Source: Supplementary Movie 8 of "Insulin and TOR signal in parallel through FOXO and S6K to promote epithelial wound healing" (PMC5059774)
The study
The authors use a laser to destroy one or a few cells in the epidermis of living, anaesthetised third-instar larvae, film the healing by spinning disk confocal microscopy, and test what insulin and TOR signalling do in it.

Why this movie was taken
FOXO is a transcription factor whose location, nucleus or cytoplasm, serves as a readout of insulin signalling. Here FOXO-GFP (green) is over-expressed in the epidermis (A58-Gal4, UAS-foxo-GFP), so the green signal shows where the FOXO protein is. There are two parts, labelled in the frames: A, after mounting and during initial imaging, with a clock in seconds starting at 0 sec, scale bar 20 µm; B, after laser wounding, with a separate clock in minutes reaching 455 min, scale bar 29 µm. Each frame is a merge of 57 confocal planes 0.28 µm apart. The number of cells wounded, the frame interval and the exact zero of the clock in B are not stated for this movie.

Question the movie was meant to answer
Where is over-expressed FOXO in epidermal cells during imaging and after a wound, and does this differ over time or with distance from the wound?

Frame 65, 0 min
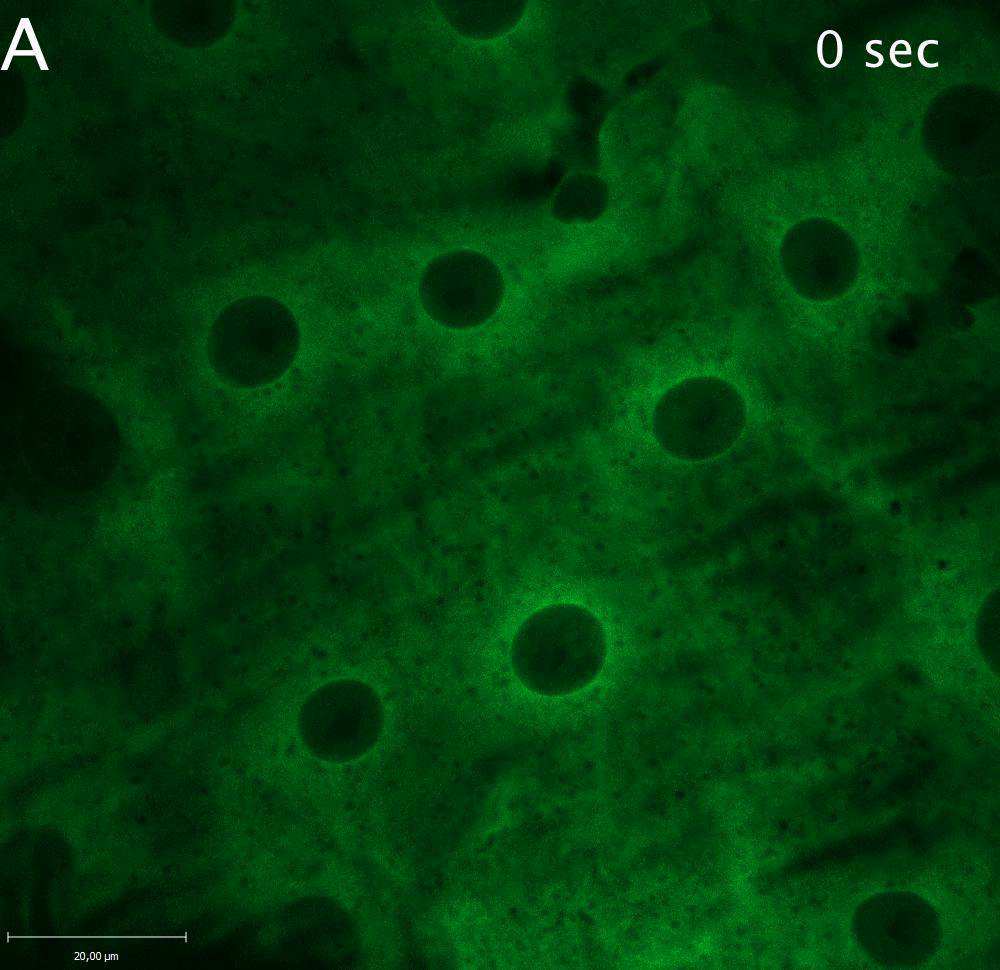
The larval epidermis is a single sheet of large, flat, polyploid cells beneath the cuticle that they secrete. In these cells FOXO reports insulin signalling: from other work, active insulin receptor drives PI3K and Akt, Akt phosphorylates FOXO, and phosphorylated FOXO is held in the cytoplasm, bound by 14-3-3 proteins. When the pathway falls, or stress kinases such as JNK counter it, FOXO enters the nucleus and switches on its target genes. The experiment asks whether mounting and imaging alone move FOXO, and then whether a laser wound does so, near or far from the damage.

At this first time point the epidermis is unwounded and FOXO is mainly cytoplasmic. Every clearly visible nucleus, round and about 10 µm across, holds much less FOXO-GFP than the cytoplasm around it, and some contain a still darker patch, probably the nucleolus. This fits active insulin signalling keeping FOXO out, although over-expression means the absolute levels are not physiological. FOXO-GFP is strongest just around several nuclei, probably because the flat cell is thickest there, and the many small dark specks are probably vesicles or organelles that exclude it. Because FOXO fills the cytoplasm rather than marking membranes, cell borders are hard to trace.

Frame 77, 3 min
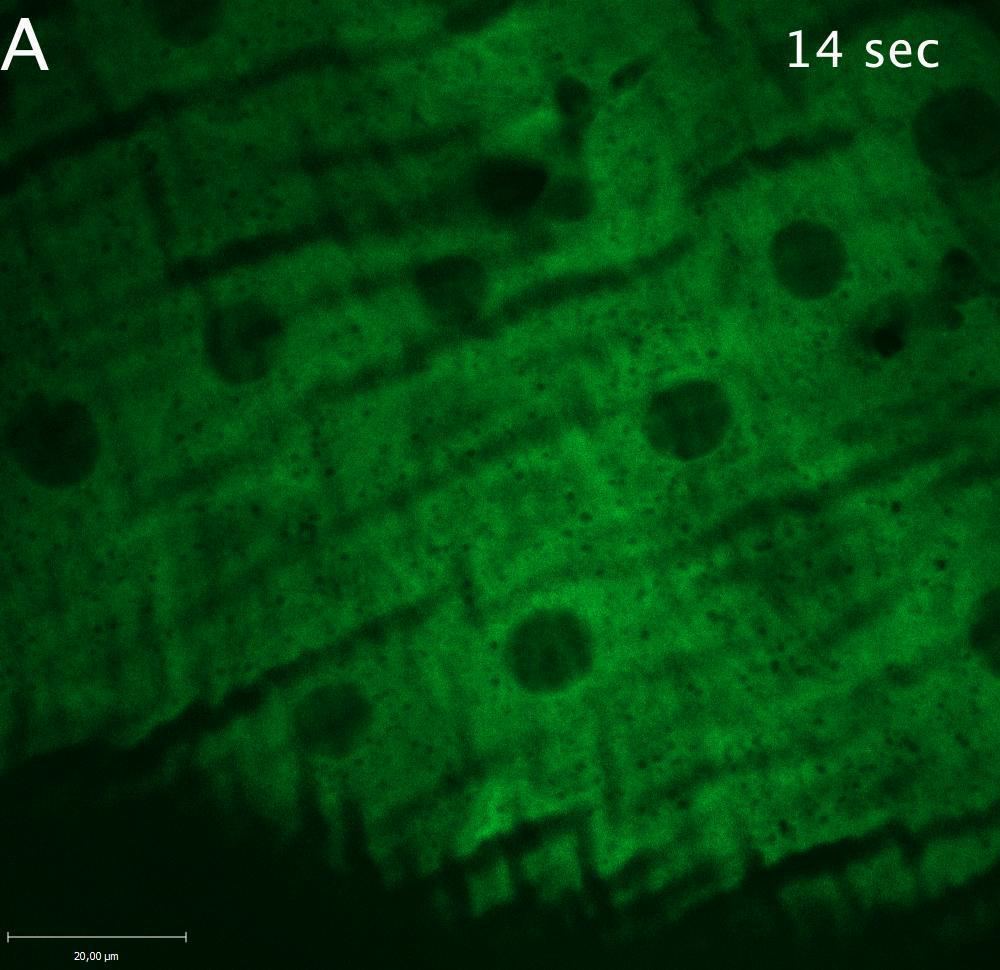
FOXO stays mainly cytoplasmic over these 14 seconds by the movie's clock, so nothing here suggests that insulin signalling has fallen. The same nuclei, in nearly the same places, still hold less FOXO-GFP than their surroundings. Several look smaller, blurrier and less dark, but this is weak evidence for import: FOXO shuttling usually takes minutes, and cytoplasm above or below the edge of a nucleus would fill in its signal.

What has changed is probably the depth being viewed, through focus or slight movement of the larva. The epidermis now shows long, roughly parallel FOXO-poor furrows with short cross-branches, probably folds where cuticle indents the apical surface, although impressions from underlying muscle are possible. The empty corner is probably where the curved body wall leaves the imaged depth; no wound has been made. The bright cytoplasm around nuclei has evened out, supporting the earlier view that it reflected cell thickness rather than FOXO gathering there.

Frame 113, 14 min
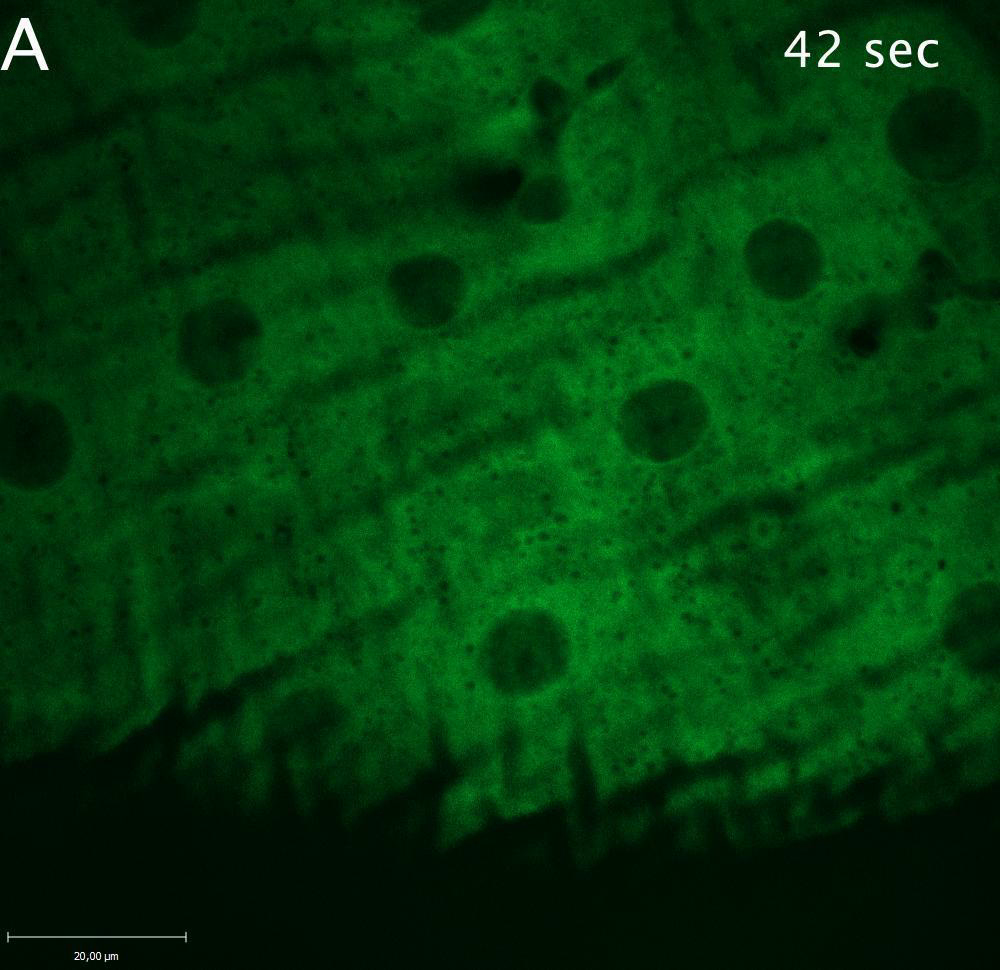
FOXO remains mainly cytoplasmic through 42 seconds, so neither mounting nor this first imaging has yet visibly driven it into nuclei. The two nuclei that looked blurred and partly filled at 14 seconds are again round, sharply bounded and FOXO-poor, which supports a depth effect rather than import.

One nucleus close to the curved margin was distinct at 28 seconds and is now almost lost in its surroundings. Here too FOXO entry is unlikely: the adjacent epidermis leaves the imaged depth at the same time, and nuclei farther in stay FOXO-poor. The whole sheet has shifted together by about 3 µm and the furrows have softened, so the body wall is probably still settling or moving slightly, not being remodelled by its cells.

This gives an unwounded reference of cytoplasmic FOXO, consistent with sustained insulin signalling. It is too short, however, to exclude a response to handling or light that takes minutes.

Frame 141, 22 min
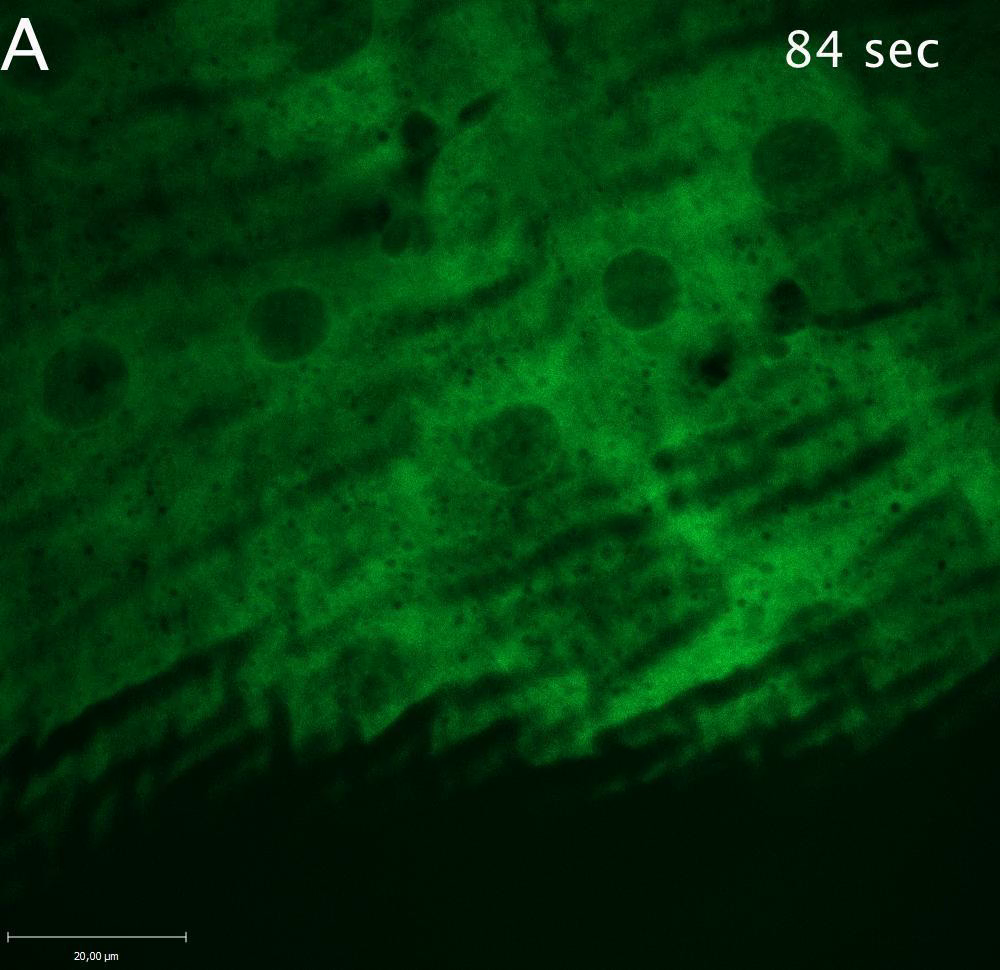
The epidermis is carried along passively as the larva's body wall shifts, while FOXO stays mainly cytoplasmic through 84 seconds. Neighbouring nuclei keep their spacing as the whole sheet slides about 16 µm, most of it between 42 and 56 seconds. Cells migrating on their own would not move this fast or so uniformly, so the cause is probably a muscle twitch, haemolymph pressure or settling in the mount. The cells near the curved margin left the imaged depth at 56 seconds and have partly returned. The furrows changed over the same seconds, which favours shallow folds in the cell surface over lasting cell remodelling.

Every distinct nucleus is still FOXO-poor, but several, including the central one, now differ less from their cytoplasm. Tilt and out-of-focus cytoplasm could explain this. However, some of these nuclei keep sharp edges, so a small early entry of FOXO, from falling insulin signalling or handling stress, cannot be excluded. If it is real, the nuclei should keep filling once the tissue is steady.

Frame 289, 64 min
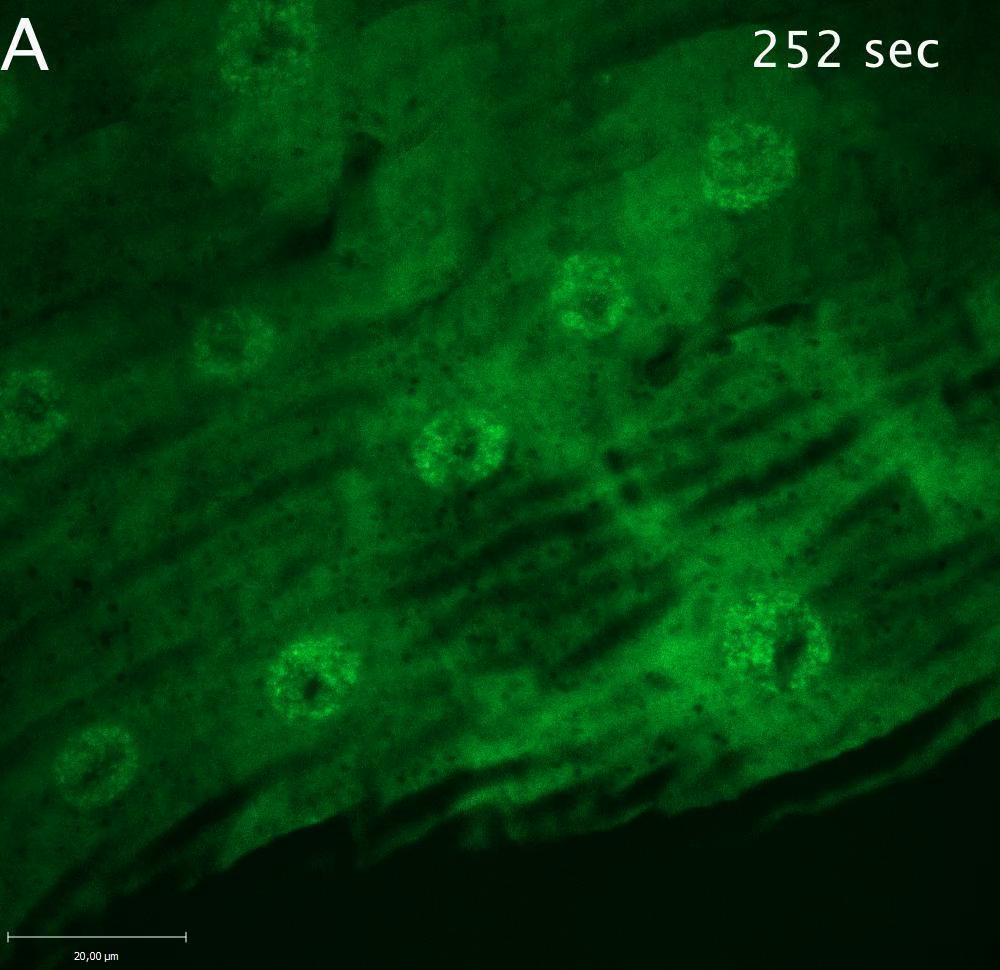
FOXO moves from cytoplasm into the nuclei across the whole unwounded field, so mounting and imaging, or the handling before them, are enough to trigger relocation. Nuclei first lose contrast with their cytoplasm: they hold about 0.6 to 0.7 of its level at 84 to 112 seconds, match it at different times between about 180 and 230 seconds, then exceed it; by 252 seconds every distinct nucleus is FOXO-rich. The tissue is nearly still from 112 to 238 seconds, so depth cannot explain this, and the fading contrast at 84 seconds was probably early import after all.

Two nuclei near the curved margin show FOXO grains first, at about 154 seconds, while some farther in lag by about 30 to 60 seconds. Inside, FOXO is granular and spares a dark patch, probably the nucleolus; the grains probably reflect binding to the polyploid chromatin.

Such near-synchrony suggests a shared cue: probably falling PI3K/Akt activity, letting FOXO lose its phosphates and 14-3-3 partners, or stress signalling from anaesthesia, low oxygen, pressure or light. The movie cannot separate these.

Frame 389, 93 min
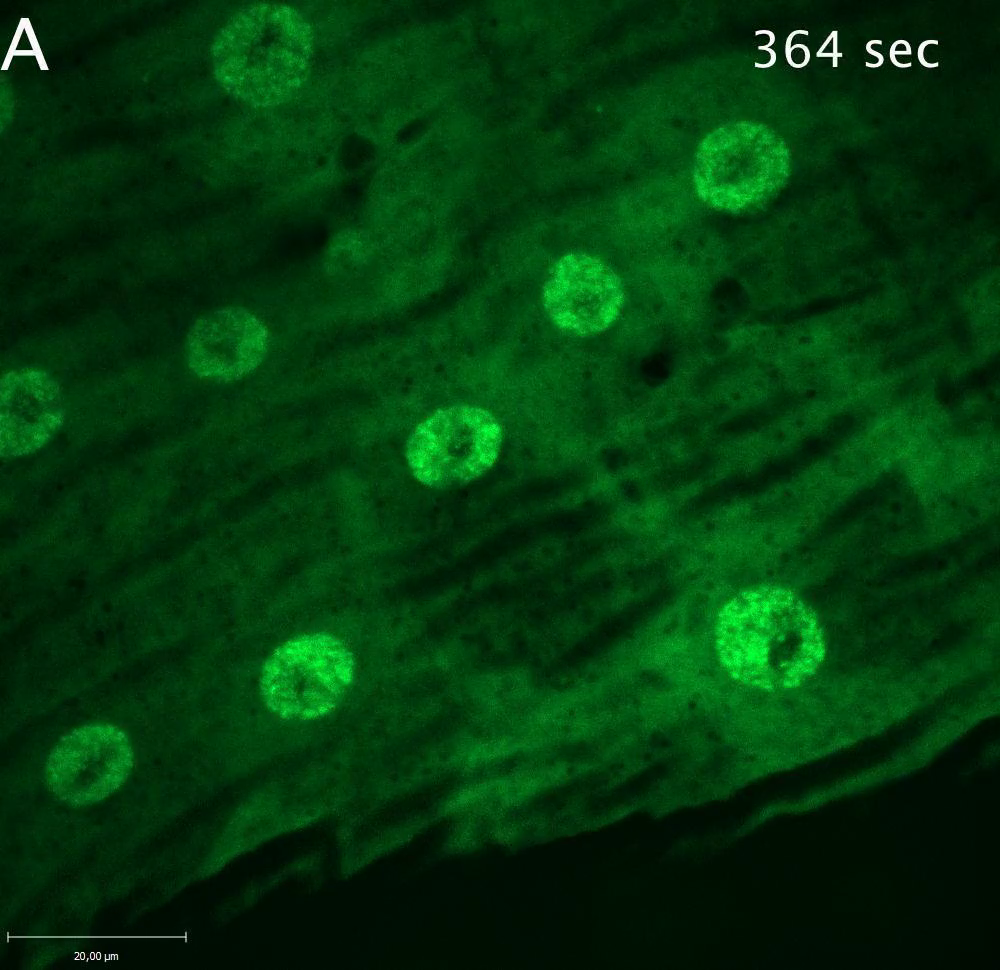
FOXO keeps leaving the cytoplasm for the nuclei through 364 seconds, so the relocation begun by mounting, handling or imaging is sustained. Nuclei brighten steadily while the surrounding cytoplasm, especially near the largest nucleus, grows dimmer. That opposite change points to redistribution of existing protein: new FOXO-GFP could hardly be made and mature in under two minutes, and bleaching would not brighten nuclei. The tissue barely moves, so depth explains little of it.

Inside each nucleus, the separate grains merge into a denser, still uneven pattern with a sharp nuclear edge, probably as FOXO occupies more of the chromatin. The presumed nucleolus still excludes it. Nuclei toward the dimmer side of the field hold less FOXO, but their cytoplasm is also dimmer, so lower expression or depth could explain this without weaker import.

Import shows no clear plateau. With no wound yet, nuclear FOXO now forms the background for part B and cannot by itself be read as a wound response.

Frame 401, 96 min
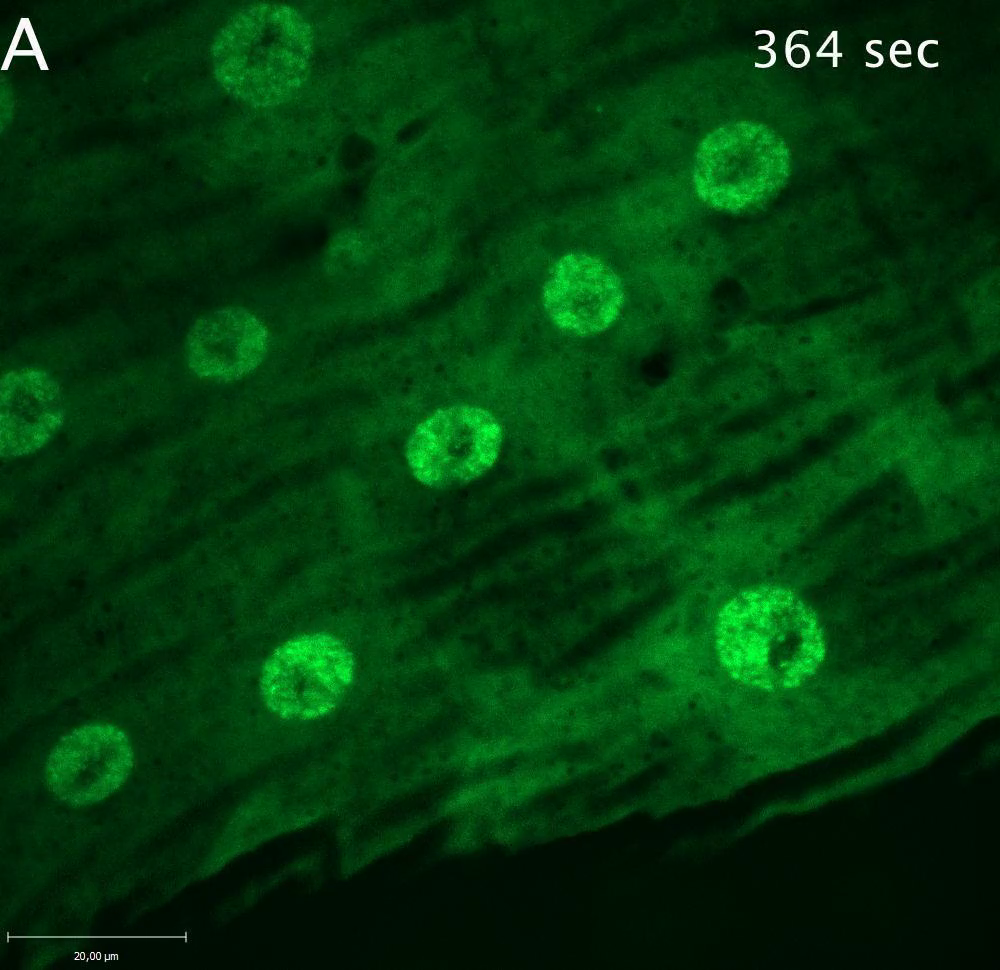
The epidermis shows no new behaviour here, because the movie's clock stays at 364 seconds and the same image is simply held. Every nucleus keeps its FOXO-rich, granular interior and FOXO-poor patch, and the cytoplasm and furrows are the same down to the small specks. This sameness therefore cannot be read as import reaching a plateau, or as a balance between FOXO entering and leaving nuclei; in the last interval that did pass, nuclei were still gaining FOXO.

The state at this point remains an unwounded sheet in which FOXO has become mainly nuclear within about six minutes, with a smaller pool left in the cytoplasm. Whether that shift would have continued, held or reversed without a wound is not shown.

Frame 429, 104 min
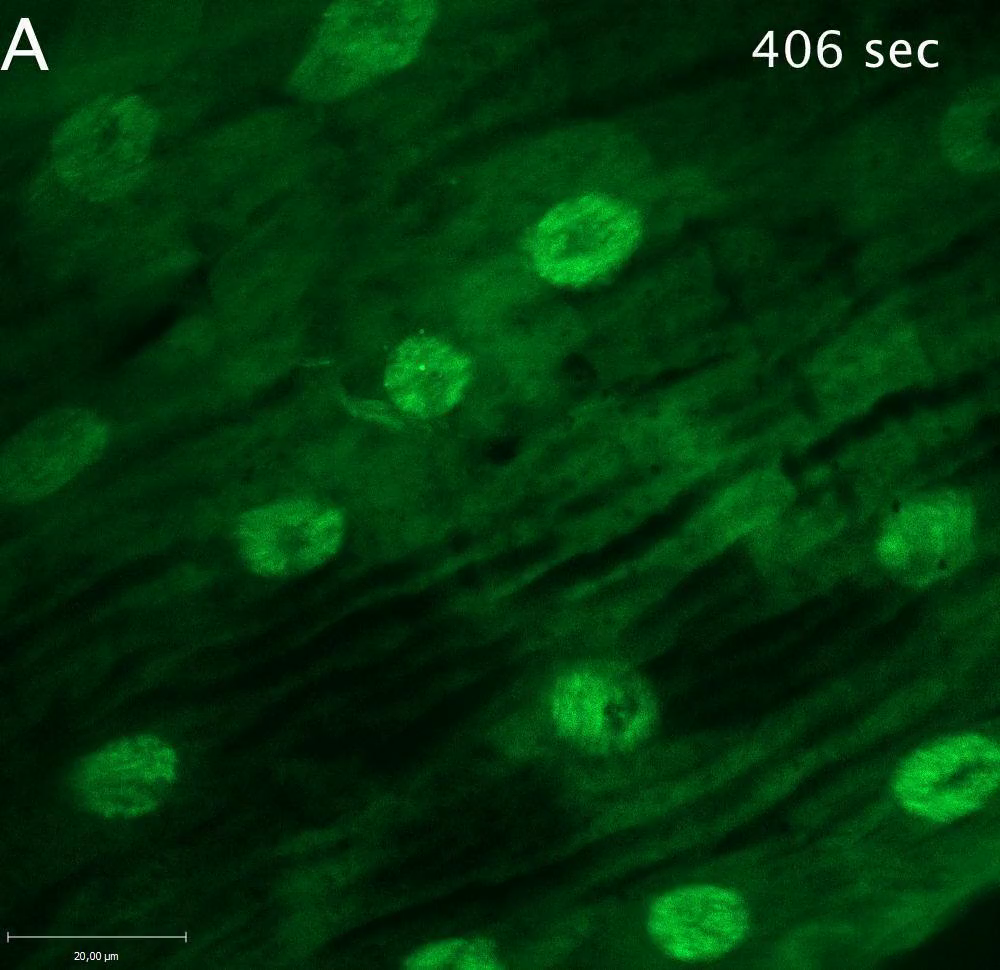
The larva's body wall moves again and carries the epidermis with it, while FOXO stays mainly nuclear through 406 seconds. The sheet slides about 9 µm by 378 seconds, pauses through 392, then shifts a further 10 µm or so in the same direction. Neighbouring nuclei roughly keep their arrangement, so muscle contraction, haemolymph pressure or settling is more likely than cell migration.

In the last step the nuclei look dimmer, stretched and streaked along the furrows. The tissue probably moved while the stack was being taken, so this is not evidence of FOXO export or altered chromatin binding. Before that blur, most nuclei exceed their cytoplasm slightly more at 378 and 392 seconds than at 364, so import had probably not stopped. Some nuclei brighten while others dim as the sheet moves, which points to a change in depth and leaves the rate of import uncertain.

Cells carried in from beyond the curved margin and the edge of the field also have FOXO-rich nuclei. Relocation therefore extends past the cells first followed, which fits a shared cue, but stray light reaching these neighbours cannot be excluded.

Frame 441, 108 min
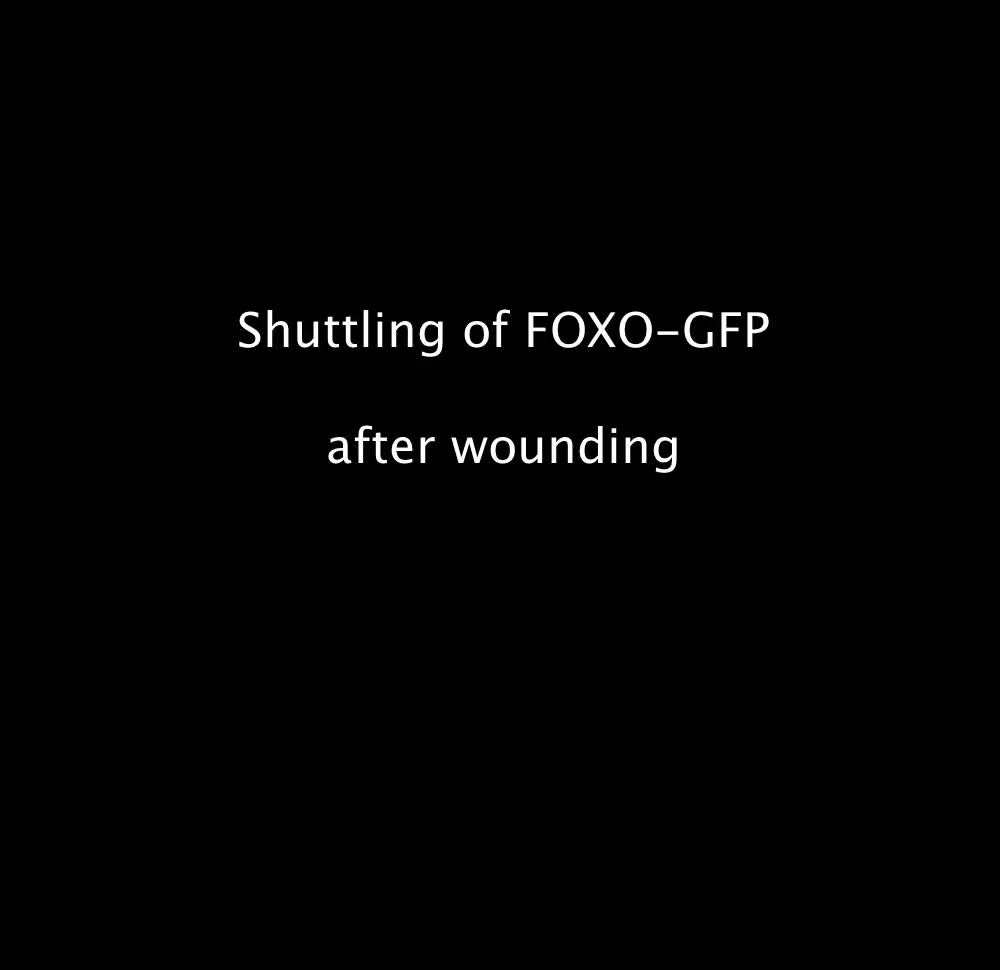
The epidermis is not shown here: a title card closes the unwounded part and announces FOXO-GFP shuttling after wounding, so no cell behaviour can be read from this interval. The last view of the unwounded sheet, at 406 seconds, leaves FOXO mainly nuclear, with no sign yet of its return to the cytoplasm. Whether it would have come back without a wound remains unknown, as do the time that passes before part B and whether the same larva is used.

This sets how the wounded tissue should be read. Nuclear FOXO at the start of part B could be left over from mounting and imaging rather than caused by the laser. A difference between cells beside the wound and distant cells would point to a local cue, such as damage signals or JNK, which is known from other work to be active in larval wound-edge cells. A later return to the cytoplasm across the sheet would instead suggest that PI3K/Akt signalling is recovering.

